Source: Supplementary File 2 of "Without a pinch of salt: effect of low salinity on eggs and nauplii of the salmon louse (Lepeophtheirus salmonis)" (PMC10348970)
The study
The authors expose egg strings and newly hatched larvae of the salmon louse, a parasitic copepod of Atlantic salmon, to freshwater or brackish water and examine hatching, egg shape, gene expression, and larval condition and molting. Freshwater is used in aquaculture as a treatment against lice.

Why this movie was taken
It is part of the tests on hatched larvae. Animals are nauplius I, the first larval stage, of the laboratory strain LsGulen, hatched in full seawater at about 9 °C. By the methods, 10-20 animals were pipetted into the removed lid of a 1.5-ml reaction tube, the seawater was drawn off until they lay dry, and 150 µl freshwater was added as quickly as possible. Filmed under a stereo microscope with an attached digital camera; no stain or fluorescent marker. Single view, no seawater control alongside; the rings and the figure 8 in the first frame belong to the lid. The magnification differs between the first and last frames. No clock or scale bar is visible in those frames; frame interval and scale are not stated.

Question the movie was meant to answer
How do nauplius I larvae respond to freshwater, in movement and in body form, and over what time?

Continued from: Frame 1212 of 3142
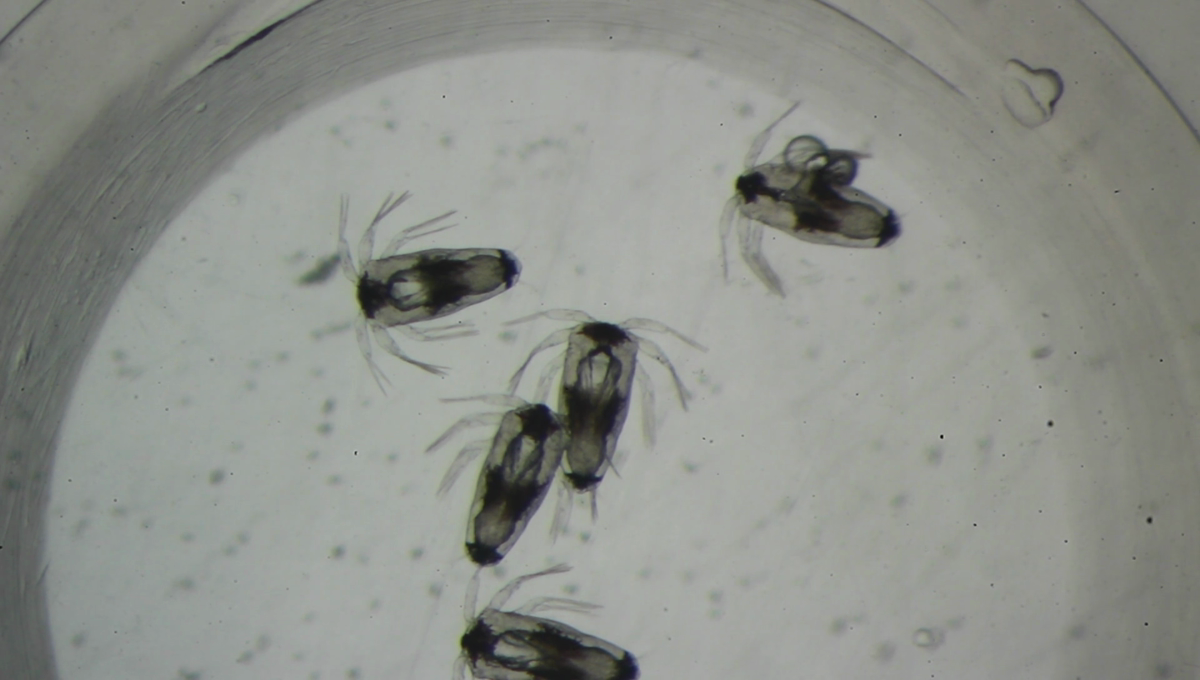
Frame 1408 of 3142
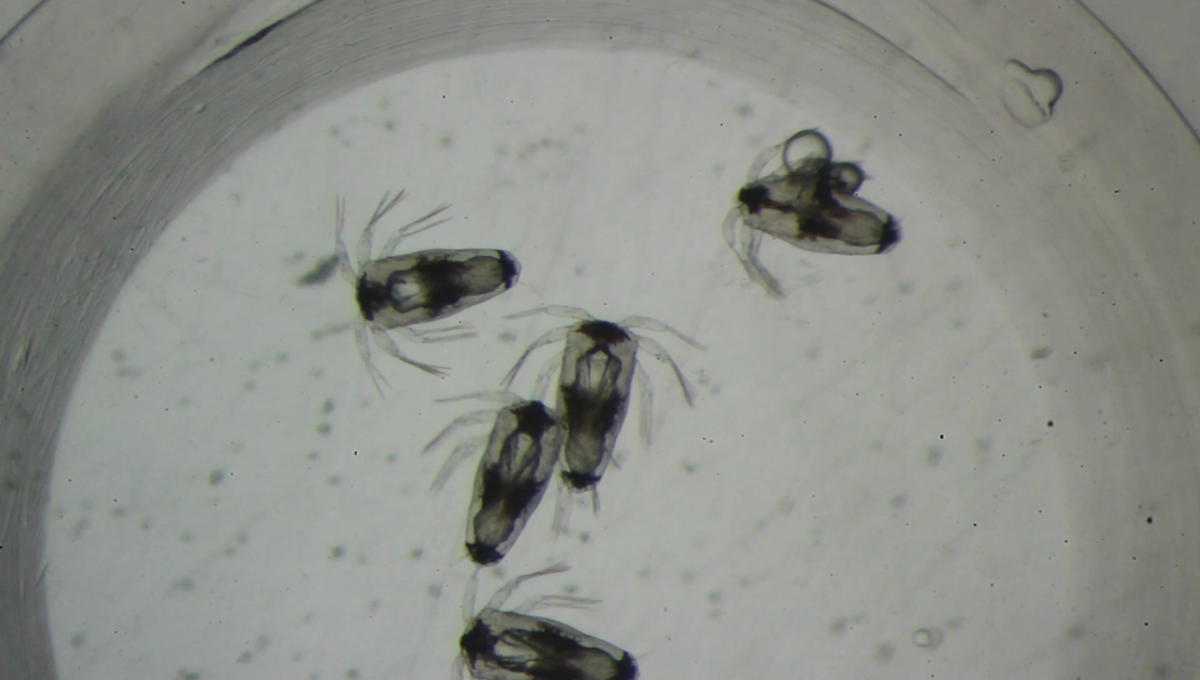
The burst nauplius has nearly finished expelling its contents, and the rupture is settling into a stable wound. The larger vesicle keeps expanding only early in the interval, then holds its round shape and size, while the smaller one stops growing and stays as a compact ring against the torn flank. Most of the body's pressure has probably been released, leaving wall tension in the larger vesicle to balance its remaining osmotic inflow. Its smooth, persistent outline suggests a closed membrane, perhaps gut wall, though its tissue origin remains uncertain.

The torn larva turns slightly, and its foremost limb on the intact side gradually folds back over the next. Slow rolling or loss of internal fluid pressure could explain this; no repeated beat appears.

The other four remain swollen but intact. Slight shifts in the limbs of two show no stroke cycle and may be passive. Swelling continues: the lone larva, the one that can be measured cleanly, broadens by another 1-2 percent at unchanged length, about the same slow rate as before the first burst. Its neighbour's rupture marks no pause in water entry, so pressure is probably still building in the intact larvae.

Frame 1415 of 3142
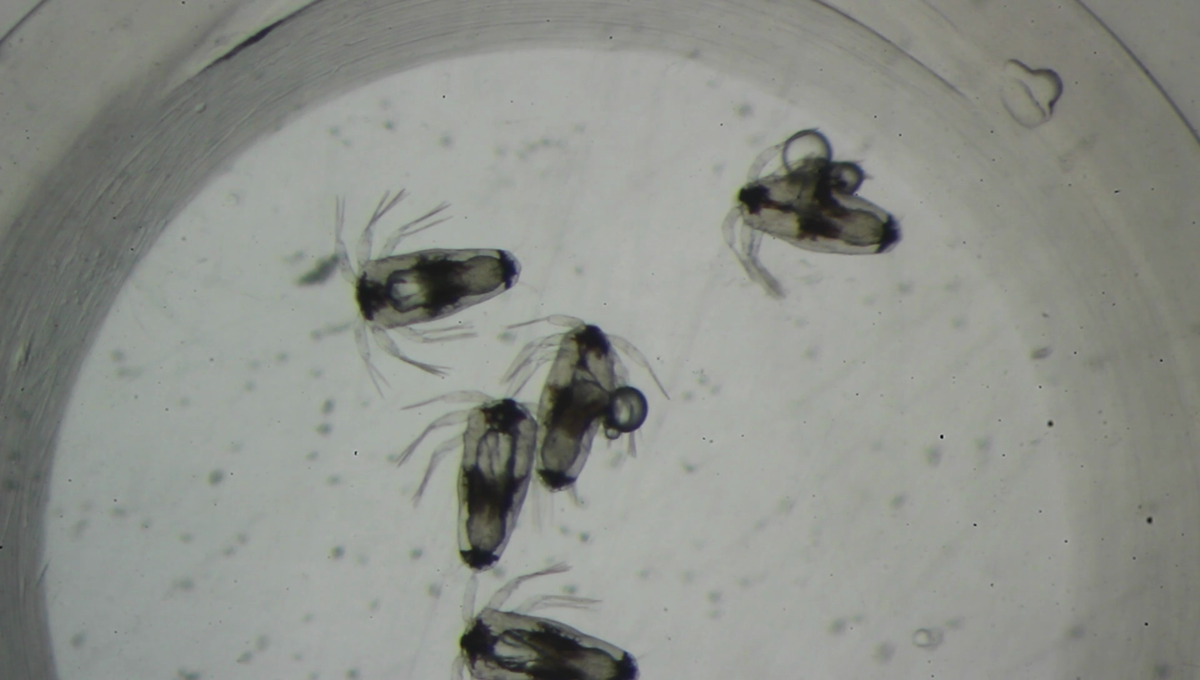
A second nauplius has burst: the front member of the touching pair fails within one frame step. Its flank gives way behind the limb bases on the side facing away from its partner, and dark tissue is drawn toward the opening. A clear, rounded body and a smaller one emerge, while the larva narrows and its pale central area collapses. Such sudden slimming fits release of stored internal pressure.

The clear body appears almost at full size, then mainly rounds up, so body pressure probably pushed it out; osmotic inflation alone would probably be too slow. It may be inflated gut wall, but a lipid droplet is possible here.

The larva recoils away from the tear and pushes its partner's head end aside, turning it by roughly 15–20 degrees. This turn is passive, and the partner remains swollen but intact.

Two similar lateral ruptures suggest a shared weak region in the front half of the body, the part that swells. Both larvae were still broadening when last seen whole or shortly before, which fits pressure rising until a cuticle near its limit gives way.

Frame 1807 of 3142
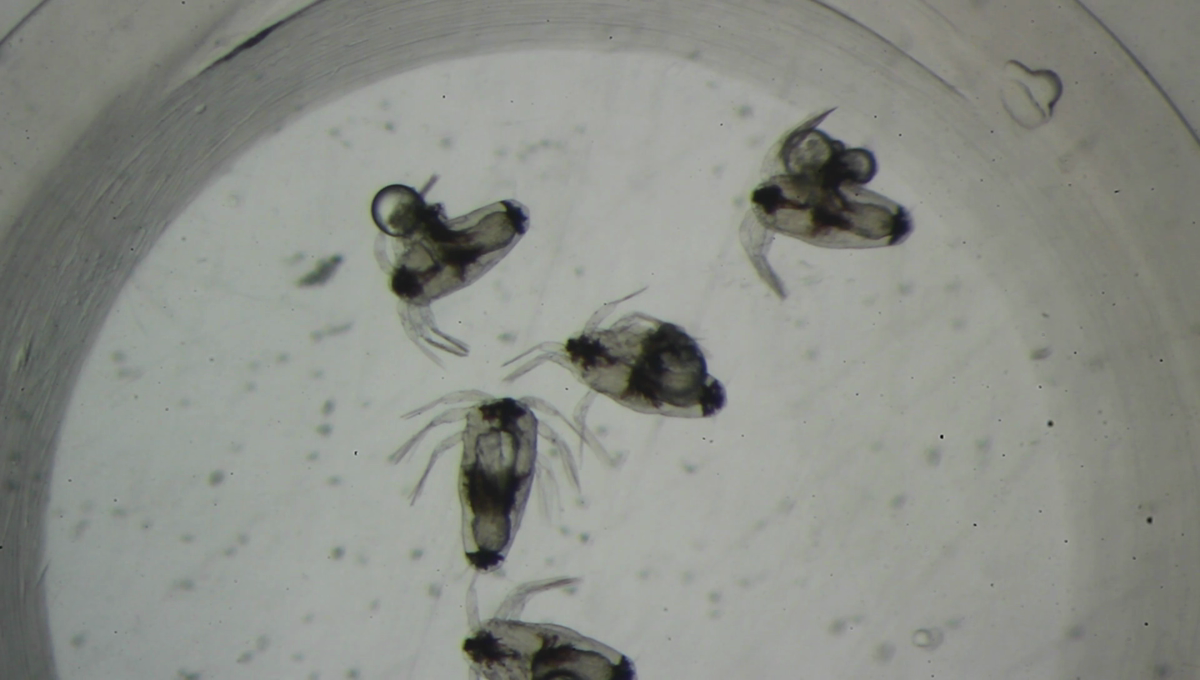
A third nauplius has burst and a fourth probably has, so rupture is now the common outcome rather than one weak animal's fate. The intact larva farthest from the lower edge tears through its flank near the limb bases early on. Its clear vesicle then enlarges and holds steady while the body bends and turns, dark tissue stretching toward the wound. The larva at the lower edge abruptly loses its long pale centre and later shows a rounded dark structure there, but its torn side may lie out of view.

In the previously burst member of the pair, the vesicle keeps enlarging, which weakens the lipid-droplet option. This larva swings away from its partner and the vesicle comes to lie across its body, without visible strokes, probably a passive roll driven by the vesicle's buoyancy or residual flow.

Limbs of several ruptured larvae fold together, supporting lost internal pressure as the cause. Only the rear partner is clearly intact, still swollen with limbs spread.

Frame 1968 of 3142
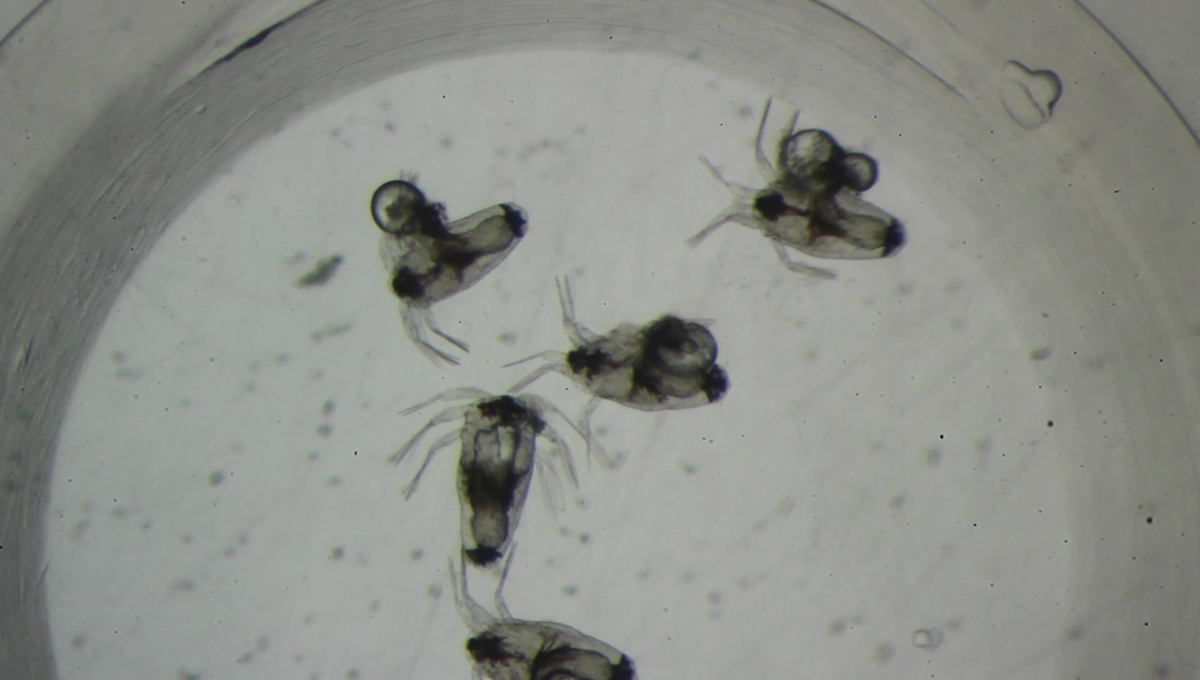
The burst nauplii are reopening their limbs, so the folding after rupture was not a permanent collapse. In the front member of the touching pair, a swept-back limb swings forward early in the interval and stays there. The larva nearest the lid ring then separates its bunched limbs and fans them out progressively, and the larva at the lower edge follows. The staggered timing, with bodies barely moving, argues against a shared current.

My earlier claim that limb folding supported lost internal pressure now looks too strong: rupture may have triggered a muscle contracture that is slowly relaxing, letting elastic limb joints spring back. Slow contraction of surviving muscle, or refilling of the limbs behind a plugged wound, is also possible. Each movement is one-way, without the repeated beats of swimming, so this is not recovery.

The vesicles of the burst larvae largely hold their size, suggesting that expulsion has nearly stopped. The rear partner, however, is no longer sound. Dark head tissue spreads toward one front corner and, late in the interval, bulges past the body outline at the base of the foremost limbs, growing into a small ragged clump. Its trunk stays swollen and its limbs spread, so this is probably a small breach or a failing limb joint that leaks tissue without releasing the main pressure.

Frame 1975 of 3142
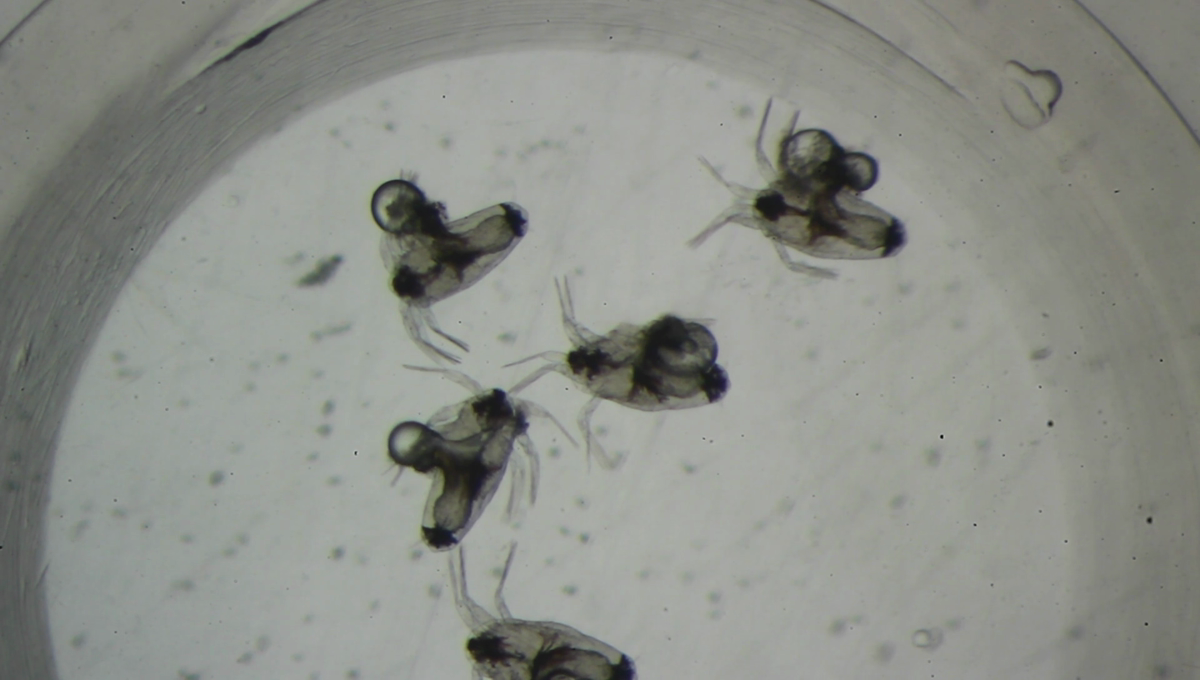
The last swollen nauplius over the disc has now burst, so its longer survival was a delay rather than tolerance. Within a few frames the rear partner's flank gives way behind the foremost limb, and a clear, rounded vesicle emerges at nearly full size. Such speed again points to stored pressure pushing it out rather than slow osmotic inflation. The tear opens on the side opposite the clump of dark tissue already leaking from its head corner. That clump stays in place, so the small leak neither grew into the main tear nor relieved enough pressure to prevent it. The pale central area loses its columned shape, and dark tissue stretches from the midline to the vesicle in apparent continuity with the rear gut region, which supports a herniated loop of gut, though not conclusively.

The rear swings toward the wound and the body bends around it, while the other larvae stay still, so this is local recoil. Limbs opposite the tear draw closer to the body, and those beside it are displaced or hidden; contracture or pressure loss could explain this. Four clear lateral ruptures now strengthen the case for a shared weak region.

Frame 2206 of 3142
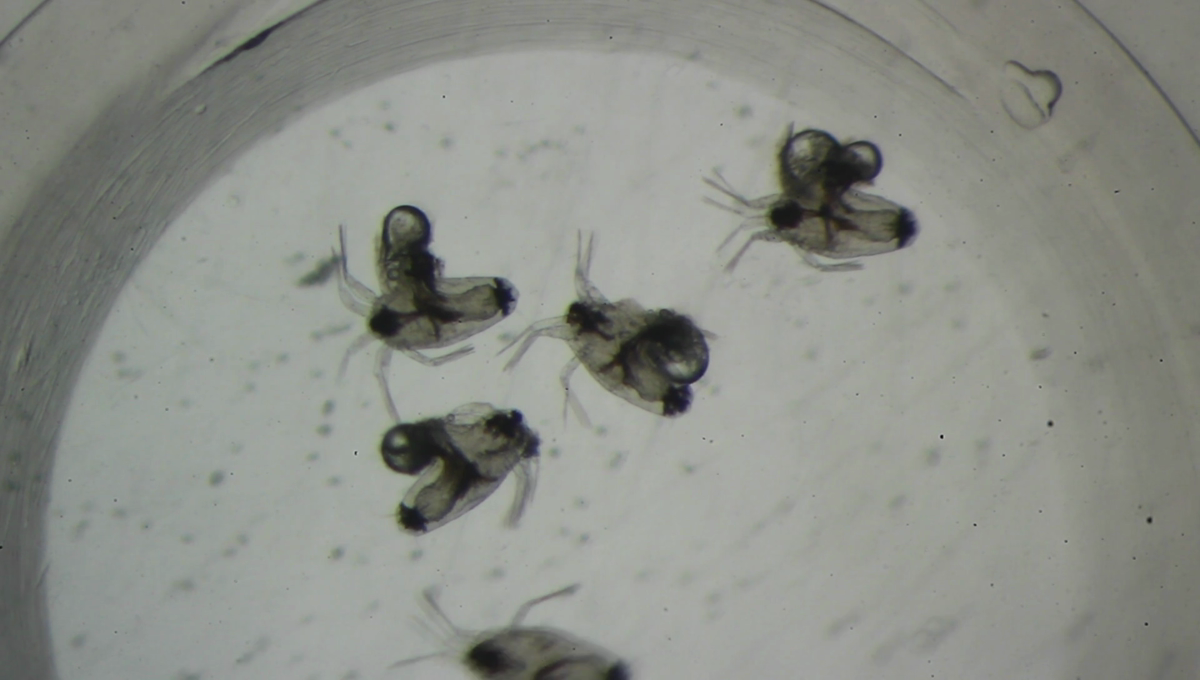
The last burst nauplius is repeating the fold-after-rupture sequence, while one that burst earlier is reopening its limbs. The rear partner turns sharply soon after failing, then draws its spread limbs back against its body over the following frames. Its vesicle enlarges only early, takes in a dark, rounded inclusion, then holds its size and looks darker throughout. Tissue is probably still being pushed in, although a roll could also change its appearance.

The third larva to burst, the one that lay apart from the pair, turns slowly and fans its bunched limbs to both sides, so the earlier reopening was not confined to a few individuals. Folding and later reopening fit a muscle contracture that relaxes, though rolling may expose hidden limbs. Its vesicle lengthens from a sphere into a blunt tube continuous with the dark midline tissue, strengthening the case for herniated gut over a lipid droplet.

The other bodies turn or drift passively; no limb beats repeat, and nothing suggests recovery.

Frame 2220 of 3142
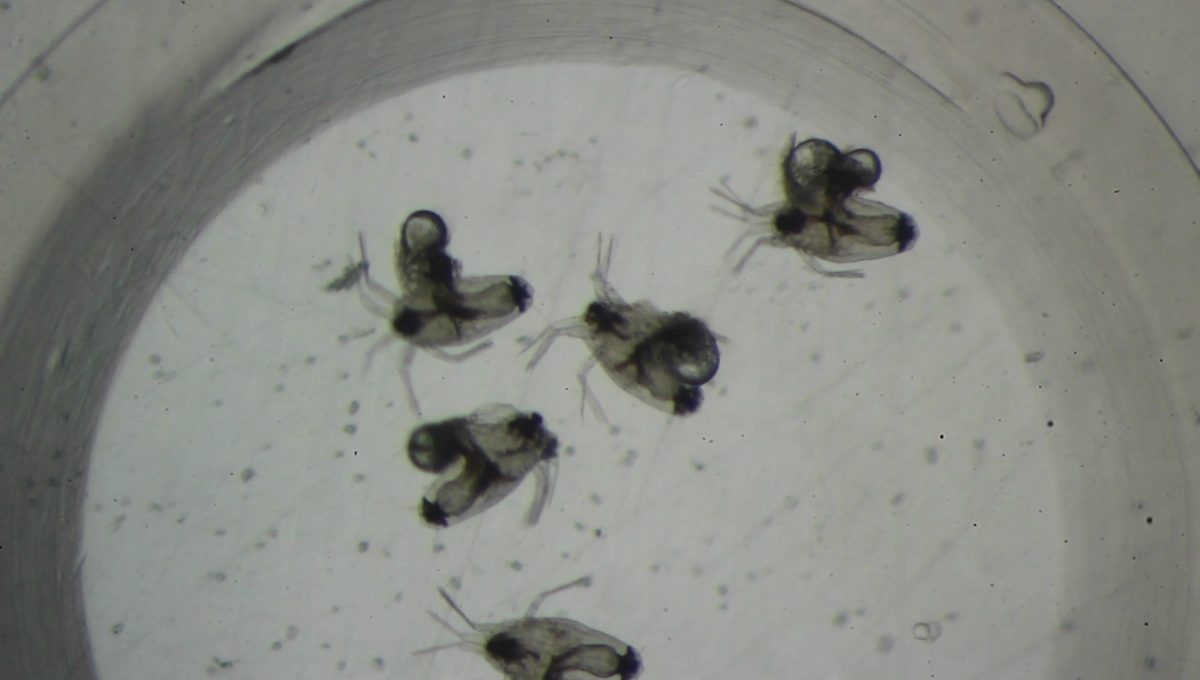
The nauplii show no new biological response over this short interval: after rupture, bodies, limbs and vesicles have reached a temporary standstill. All five keep their spacing and headings as the operator zooms out slightly, so the common shift and shrinkage are optical. The rear partner's limbs stay folded while the other larvae hold theirs spread, without a single stroke. If contracture is what keeps those limbs folded, it has not visibly relaxed yet.

The vesicles shrink only in step with the bodies, so neither further expulsion nor osmotic inflation is detectable. Focus has moved toward the lid floor, which explains the sharper limb tips and the altered shading of the vesicles.

The larva at the lower edge now reveals a pale, dark-edged loop inside its rear half, probably displaced gut. Its visible flank is smooth and no vesicle protrudes there, so its rupture remains probable rather than confirmed, with part of the body still out of view.

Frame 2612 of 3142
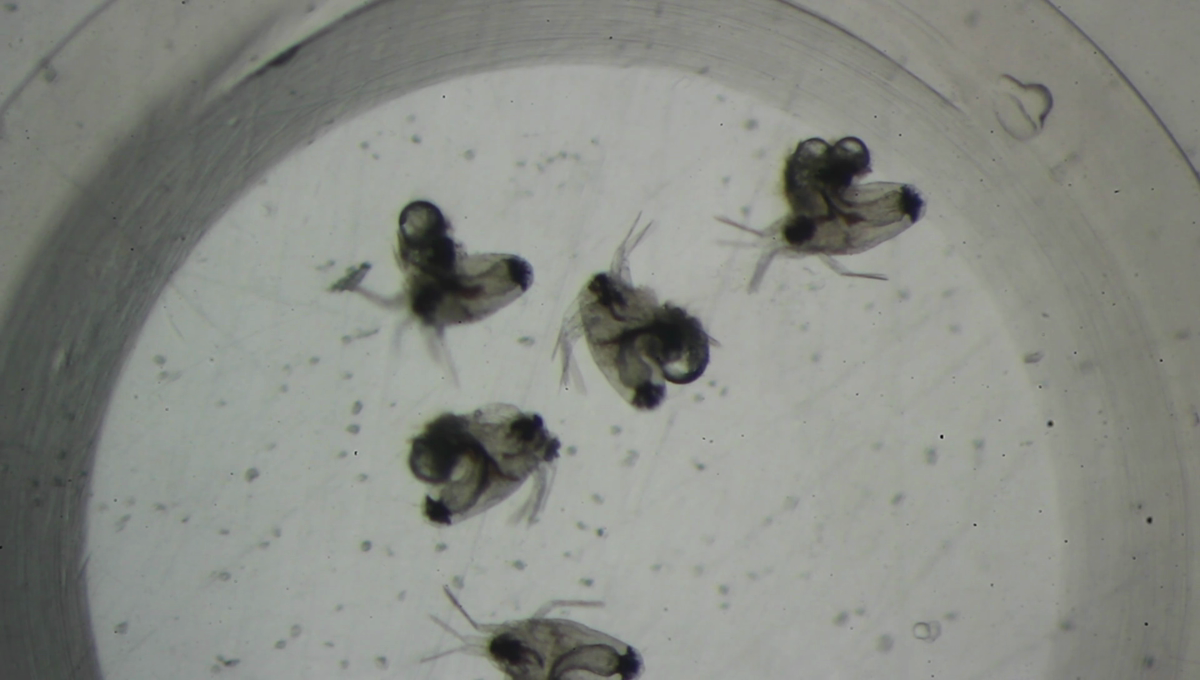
The burst nauplii are still changing posture, so the standstill was brief and limb reopening is not always final. Late in the interval, the front member of the former pair sweeps the spread limbs on its intact side back against its body and turns by roughly 20 degrees. These limbs move against the body's turn, so rotation within the plane cannot explain the folding. A slow contraction of surviving muscle could do both, although a roll might contribute. This weakens my simple account of one contracture that relaxes. No return stroke follows, so it is not swimming.

The third larva to burst gradually swings a swept-back limb outward, while the rear partner's limbs stay folded.

The herniated tissue also changes. The rear partner's vesicle bends toward its rear end while dark tissue gathers at its base; its clear window dulls, but a rounded tip remains. The larger vesicle of the larva nearest the lid ring looks smaller, now about equal to its companion. Partial deflation, leakage or tissue contraction could explain this, but rolling may hide parts of either vesicle.

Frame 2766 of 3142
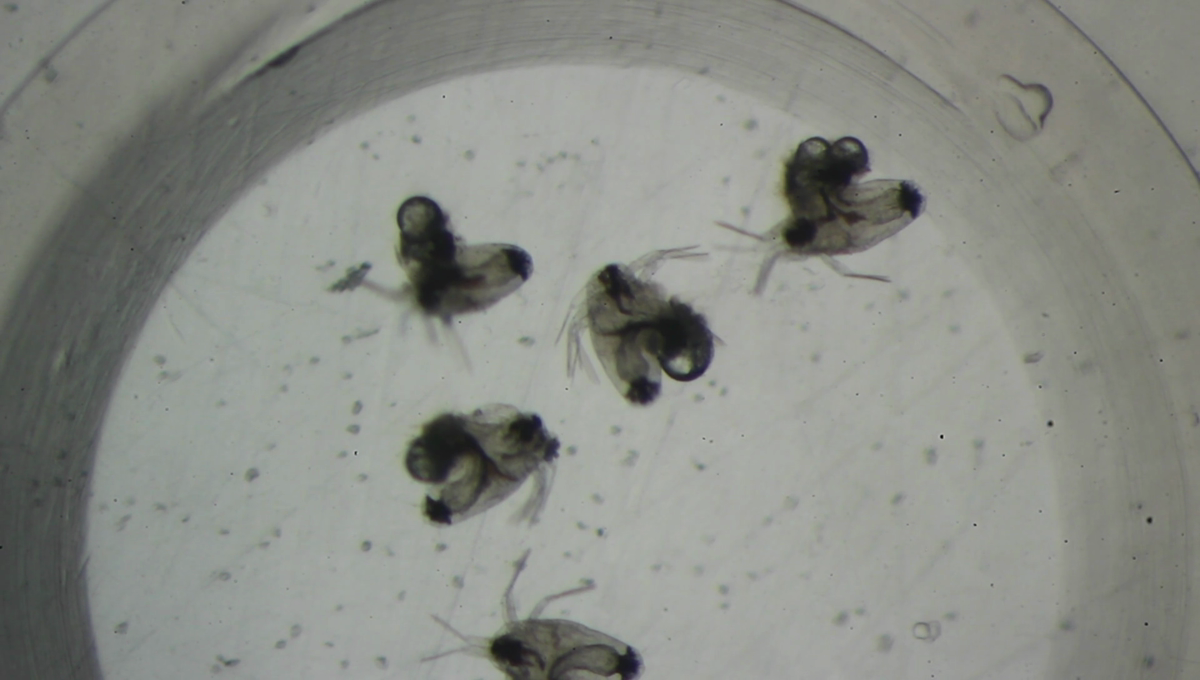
The burst nauplii are still moving single limbs, slowly and one way, so some muscle or limb-joint tension is still changing after the body wall has failed. In the front member of the former pair, the spread limbs on the torn side sweep steadily backward through about 40 degrees. Its body turns only a few degrees in the same direction, and the folded limbs on the other side barely change. In the larva at the lower edge, whose body stays put, the foremost limb swings from pointing forward to standing out sideways. The limb behind it shifts slightly forward, so a whole-body turn cannot explain both movements.

Quiet neighbours argue against a shared current. Slow contracture spreading unevenly from muscle to muscle, as salt balance fails, is the likeliest cause; unequal relaxation of opposing muscles is also possible. No return stroke follows, so coordinated swimming remains absent.

The vesicles largely keep their size and the rear partner's limbs stay folded. The deflation suggested earlier has not visibly continued.

